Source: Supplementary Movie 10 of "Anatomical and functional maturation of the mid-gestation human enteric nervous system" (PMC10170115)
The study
The authors examine the structure of the enteric nervous system in second-trimester human fetal intestine, and film pieces of intestine kept alive outside the body to study how they move.

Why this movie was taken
It is the drug-treated partner of a baseline movie (Supplementary Movie 9). It shows a 25 mm segment of duodenum at 21 postconceptional weeks after adding tetrodotoxin, a sodium channel blocker used to silence neuronal activity (1 µM in the main text; the movie legend says 100 mM). The tissue is pinned along its mesenteric border in an organ bath of circulating, gassed Krebs solution at 37 °C and filmed from above with a monochrome camera. There is no fluorescent marker: the pale band is the gut segment on a dark background. Single panel; proximal is left, distal is right. The recording covers 10 min, played at 20x speed; the camera recorded at 3.75 frames/s, but the file contains repeated frames. No clock or scale bar is visible in the first and last frames.

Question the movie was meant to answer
What contractions, if any, does the duodenum make with neuronal activity blocked, and where, how often and in which direction do they travel?

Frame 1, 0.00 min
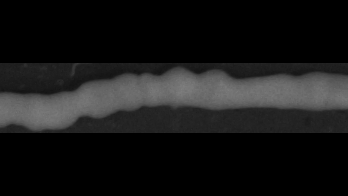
This segment of fetal duodenum is a muscular tube whose circular muscle narrows it and whose longitudinal muscle shortens it. In mature gut, interstitial cells of Cajal generate slow electrical waves that spread through coupled muscle and pace its calcium entry and contraction. Enteric neurons shape that activity, with excitatory neurons driving contraction and inhibitory neurons relaxing the muscle, and so can organise it into propulsive patterns. Tetrodotoxin blocks the sodium channels that carry most neuronal action potentials but should leave the muscle's calcium-driven contraction largely intact. Any movement that persists is therefore probably myogenic, paced by muscle or interstitial cells, although resistant sodium channels or spike-independent transmitter release could contribute. In mouse and chick embryos, the earliest gut contractions are of this kind.

At the start, the wall is not uniformly relaxed in outline: rounded bulges alternate with shallow indentations through the proximal and middle segment, while the distal part is smoother and more even in width. The indentations could be rings of contracted circular muscle, with bulges where the wall is relaxed or luminal contents have been displaced. Resting shape, bending or pinning along the mesentery could look the same. One frame cannot show whether any indentation is active or travelling; that requires seeing it deepen, release or move.

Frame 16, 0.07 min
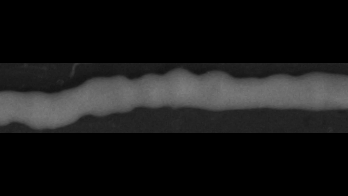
Circular muscle in the proximal-middle duodenum is contracting despite tetrodotoxin. A barely marked dip between two bulges sharpens into a notch, and the tube there narrows by about a fifth within two seconds. The opposite margin is drawn in too, as expected for a partial ring. This answers part of the earlier uncertainty: at least this indentation is active, not just resting shape or pinning. After those two seconds the diameter already begins to recover. The notch still looks deeper and broader on one margin because the whole tube bends there, so notch depth alone would overstate how long the ring tightens.

As the ring forms, the wall just proximal swells slightly outward, probably because contents are squeezed into more relaxed gut, although bending could contribute. The notch drifts slightly proximally, too little and too briefly to call a retrograde wave. Farther distally, the smooth wall narrows late in the interval as a second, weaker contraction begins, while the tall middle bulges hold position. Calcium entry into coupled muscle cells probably drives the ring, but this movie cannot show whether interstitial cells pace it.

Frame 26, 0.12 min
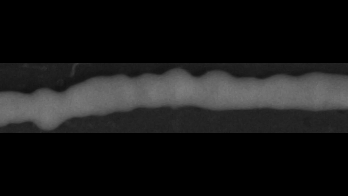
Circular muscle is now contracting on both sides of a short proximal segment, gathering it into a rounded knob within about three seconds. At the start this stretch was a broad swelling. The wall proximal to it draws inward, while the shallow dip distal to it sharpens and narrows the tube on both margins. The wall between bulges outward, most plausibly because it is more relaxed and receives displaced contents, although bending or longitudinal shortening could add to its shape.

The two narrowings close in from opposite sides, so this resembles segmentation more than a wave carrying contents one way. Meanwhile the earlier proximal-middle notch eases slightly, a cleft between the tall middle bulges deepens modestly, and the distal dip becomes slightly clearer, supporting the suspected weak contraction there. Different regions therefore seem to contract at different phases. With neuronal spiking blocked, local muscle or interstitial-cell oscillators that are only partly coupled could probably produce this, but one cycle is too little to establish a rhythm.

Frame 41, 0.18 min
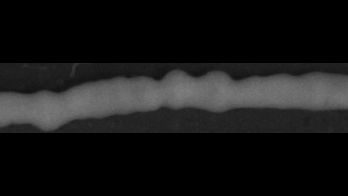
Circular muscle in the middle duodenum contracts in a staggered order, while the earlier proximal contractions relax. The cleft between the two tall bulges reaches its tightest first, one to two seconds into the interval, and then begins to reopen. The wall just proximal to the bulges next deepens steadily from a shallow dip into a sharp notch, with the opposite margin drawn in as well, so this is more likely a ring than a bend. About two seconds after that ring starts, the wall just distal to the bulges indents. With the outer two rings tight, the bulges stand out more sharply and the distal one swells on both margins, probably because contents are trapped between the rings.

Meanwhile the proximal knob narrows and flattens as its necks ease, and the earlier proximal-middle notch and weak distal dip fade. That release strengthens the case that they were active contractions. The new rings form beside fading ones with no clear travelling intermediate, and the sequence runs from the cleft outward to both sides, so this looks like segmentation rather than propagation in one direction. Neighbouring muscle thus contracts and relaxes at different phases within seconds under tetrodotoxin, probably through locally paced myogenic activity.

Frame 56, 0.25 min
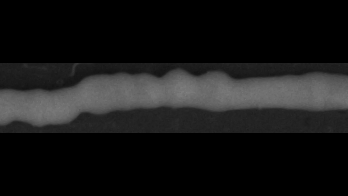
Circular muscle between the proximal knob and the proximal-middle wall is forming a new constriction while the rings around the tall bulges let go. Little happens there for about two seconds; then one margin notches quickly just distal to the knob and sharpens further. The width shrinks only modestly because the opposite margin shifts outward, so part of this step is bending or sideways displacement, perhaps from uneven longitudinal muscle shortening. The former knob spreads into a broader swelling, consistent with its muscle relaxing and accepting contents.

The ring proximal to the tall bulges reopens slightly. From the indentation distal to them, flattening extends distally as the neighbouring wall draws in modestly, the clearest hint so far of a short, distally directed spread of contraction. Earlier notes stressed stationary segmentation, but here local contraction may also recruit adjoining muscle, probably through cell coupling. Whether this becomes a propagating wave needs longer following.

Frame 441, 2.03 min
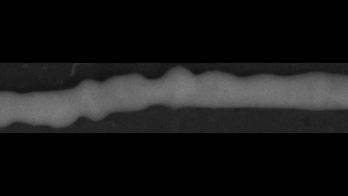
Circular muscle across the proximal and middle duodenum has settled into a regular rhythm under tetrodotoxin. From about 1.1 minutes the rings around and proximal to the tall bulges, which had contracted only once or at irregular intervals before, begin to fire in nearly every cycle. They recur about every 14 seconds, or just over four per minute, as do the proximal rings. This is slower than the roughly 10–12 contractions per minute reported for the adult human small intestine (PMC3989585), which may reflect immature pacemaker or muscle membranes.

In the latest cycle the neck distal to the proximal knob narrows by about a fifth over three to four seconds, holds, then eases; the neck proximal to the knob tightens with it. The ring distal to the tall bulges tightens at the same time, the cleft between them about two seconds later, a ring farther proximally two seconds after that, and the ring beside the tallest bulge last. The order within the middle duodenum is broadly distal to proximal, but each ring forms almost in place, favouring local oscillators with set phase differences over one travelling contraction. The tallest bulge barely changes width, so it is probably partly resting shape or pinning. Beyond the ring distal to the tall bulges, where weaker rings pulsed in the first minute, the wall is now nearly still. Activity has therefore strengthened in the middle while it faded farthest distally.

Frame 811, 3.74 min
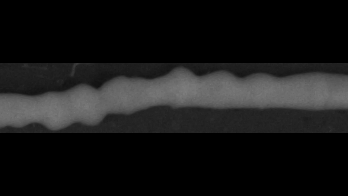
Circular muscle at the farthest distal site has rejoined the rhythm under tetrodotoxin, so almost the whole active duodenum now cycles together. That cleft pulsed weakly in the first minute, fell silent, and from about 2.4 minutes narrows again by 6–10% each cycle. The cleft between the second and third bulges was already pulsing and continues to do so, narrowing by about an eighth over two to three seconds before relaxing, with the opposite margin drawn in slightly. The two distal rings tighten at the same moment. More muscle is reaching threshold, perhaps helped by loss of tonic inhibitory nerve input, though spontaneous drift could do the same.

The rings recur about every 14 seconds along this length, and their delays hold nearly constant for several cycles. The cleft between the tall bulges and a ring proximal to them follow the distal pair by four to six seconds, and the ring beside the tallest bulge follows several seconds later, shortly before the distal pair fires again. A shared interval with steady delays suggests that the sites are entrained, probably through electrically coupled muscle or interstitial cells. The middle order runs distal to proximal, but two distant rings are in step while the ring between them is out of phase. That is nearer to segmentation among coupled oscillators than to one continuous wave.

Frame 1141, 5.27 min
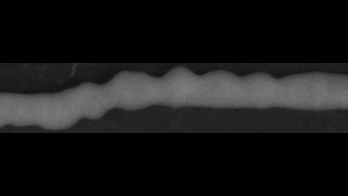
Halfway through the recording, the proximal and middle duodenal muscle keeps its phasic rhythm under tetrodotoxin, with key rings returning after roughly 15 seconds. The proximal rings gather the wall into a knob within about two seconds, then release over several more, so these are phasic contractions and not fixed tone.

Proximal to the tallest bulge, circular muscle alternates between two nearby sites. The ring beside the bulge relaxes first; a new one then cuts the broad shoulder in two, narrowing it by about a fifth and drawing in both margins, before easing as the first site tightens again. That could be a short retrograde spread, but two out-of-phase oscillators would look the same, and the proximal knob tightens before the shoulder ring peaks, which argues against one continuous retrograde wave. Displaced contents probably shuttle between neighbouring pockets.

Distal activity has begun to fail. The cleft between the second and third bulges, a reliable ring until now, weakens after four minutes and gives its last regular pulse near 4.8 minutes. The narrowing then creeps proximally across the neighbouring bulge over 15 to 20 seconds, and that cleft stays still at an intermediate width. The cleft between the tall bulges now pulses at roughly half its earlier depth, and only the farthest distal site keeps its small, steady pulse. Pacemaker drive or muscle excitability has probably fallen locally, because neighbouring sites continue on time.

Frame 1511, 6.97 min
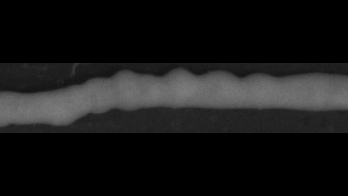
Circular muscle in the middle and distal duodenum has stopped its rhythmic contraction, leaving the activity almost entirely proximal. The cleft between the tall bulges gives its last pulse near 5.6 minutes, the shoulder ring near 5.9, the ring beside the tallest bulge near 6.3 and the farthest distal ring near 6.4. All four then hold a nearly constant width, between their open and contracted states; only a faint twitch returns distal to the tall bulges. The remaining outline is therefore resting shape or steady tone. Tetrodotoxin cannot explain both the early vigour and this loss by itself; drifting pacemaker excitability, slow tissue rundown or altered filling could each silence one region.

The proximal muscle still completes a cycle in about 15 seconds, with no obvious slowing. Circular muscle beside the proximal knob tightens within about two seconds, drawing in both margins, holds for a few seconds and eases. This quick rise after a quiet phase suits regenerative calcium entry in coupled muscle, probably without nerve spikes. As that ring lets go, wall a short way proximal indents, mainly on one margin. The pocket between them shifts proximally while the distal ring is tight, then distally as it releases. Contents therefore probably shuttle back and forth, although bending contributes, and neither contraction continues as a travelling wave.

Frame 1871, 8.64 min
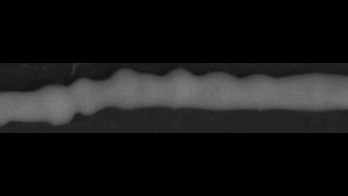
Circular muscle in the proximal duodenum is still cycling strongly nearly nine minutes into tetrodotoxin, so the myogenic drive persists there even though the rest of the segment has gone quiet. As the ring beside the knob lets go, an indentation appears successively farther proximally over about six seconds. A pocket bulges briefly ahead of it, probably from displaced contents, before the wall smooths. This extends the proximal indentation seen at seven minutes and is the clearest sign yet of a short retrograde spread, probably through electrically coupled muscle. It is shallow, mostly on one margin and fades quickly, so a delayed neighbouring oscillator remains possible.

After several nearly still seconds, the original ring re-forms within two to four seconds, drawing in both margins and swelling the wall just proximal. It returns after roughly 15 seconds or slightly longer, with no obvious slowing. The middle clefts stay fixed in width throughout the cycle and the distal ones give no more than an occasional faint twitch, so the silence there has lasted more than two minutes. The boundary lies just distal to the pulsing rings, against the bulge proximal to the tallest one, and contractions end there rather than fading gradually along the gut. That sharp edge suggests a local limit of excitability or coupling.

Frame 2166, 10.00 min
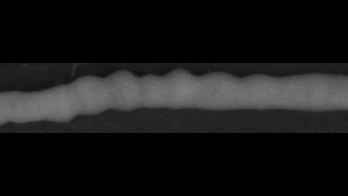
Circular muscle in the middle duodenum has woken for one strong contraction after about four minutes of silence. A ring between the tallest bulge and the bulge proximal to it narrows the tube by about a fifth in two to three seconds, draws in both margins, then eases over several more. A much weaker tightening appeared at the same place about 12 seconds earlier. The middle muscle therefore kept its ability to contract while quiet, so its silence was probably a loss of drive or excitability rather than damage.

As this ring eases, the wall beside the proximal knob tightens, but more weakly than before, and then a shallow indentation forms near the proximal end. This distal-to-proximal order would fit a short retrograde phase spread through coupled muscle. However, the most proximal wall tightens before the wall just distal to it, so separate delayed oscillators explain the sequence as well. The ring on the distal side of the proximal knob, so strong until nearly nine minutes, has almost stopped in the last minute, and the distal half stays still.

The gut thus still contracts after ten minutes in tetrodotoxin, but over a smaller length than at the start and with its active site moving. Without neuronal spiking, the muscle probably supports local phasic contractions, with no sustained wave along the segment in the cycles examined.

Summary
Circular muscle narrows the fetal duodenum in local rings and relaxes within seconds, even with tetrodotoxin present to block most neuronal spikes. The drive is therefore probably myogenic, from calcium entry in coupled muscle, possibly paced by interstitial cells of Cajal. In the first 0.25 min, rings formed and released at several neighbouring sites, squeezing the wall between them into bulges. From about 1.1 min the middle rings joined a regular rhythm, and from 2.4 min the farthest distal cleft rejoined it. At nearly every active site the typical interval was about 14 seconds, just over four per minute. Through 4 min, rings worked along roughly three quarters or more of the visible length, strong ones narrowing the tube by 15–25%. The distal and middle sites then fell silent one after another between 4.8 and 6.4 min. Only about the proximal third kept cycling, apart from faint distal twitches, until one middle ring contracted strongly again at 9.86 min. The abrupt step in the kymograph near 5.4 min is mainly a sideways displacement: both margins move together and the width barely changes.

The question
The movie answers this well for presence, place and rate. Contractions persist for all ten minutes. They are ring-like and local, recur about every 14 seconds, and retreat to the proximal third after about 6.4 min. Direction is less certain. Most rings tighten and release nearly in place. Between 1.2 and 4.5 min the middle rings keep a broadly distal-to-proximal order, and short proximally directed sequences appear around 8.64 and 10.00 min; a weak distal spread appears at 0.25 min. No sustained wave crossed the segment in the cycles examined. In the paired untreated movie, contractions occupy only about a tenth to a quarter of the length in any minute, at a similar or slightly faster rhythm. Early treated activity was thus far more widespread than baseline, and late activity only modestly so. This comparison rests on one pair, without a time or vehicle control, and nothing here verifies neuronal silence.

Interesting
First, more gut contracts early in tetrodotoxin than before it. Loss of tonic inhibitory nerve input could explain this: in mouse colon, tetrodotoxin greatly enhances contractions (PMC6416298). I am confident of the difference between these two movies, but only moderately of the cause. Vehicle controls, and blocking nitric oxide synthesis without tetrodotoxin, would test it.

Second, the middle and distal sites fall silent within about two minutes while the proximal sites continue on time. I am confident of the loss. In the untreated movie, active zones also start and stop over minutes, so drifting pacemaker excitability may be enough; rundown or altered filling remain possible. The middle ring that returns near the end argues against simple damage. Calcium imaging of muscle and interstitial cells, with luminal pressure, would separate these.

Third, sites with the same interval keep steady delays for several cycles, and some neighbours contract out of phase. This suggests entrained oscillators, which could segment contents without moving them far. The proximal bias in their order may mean that immature gut lacks the proximal-to-distal frequency gradient that favours distal travel in adults. My confidence is moderate for entrainment and low for the gradient. Gap-junction block, and intrinsic rates of isolated short pieces across ages, would test both.

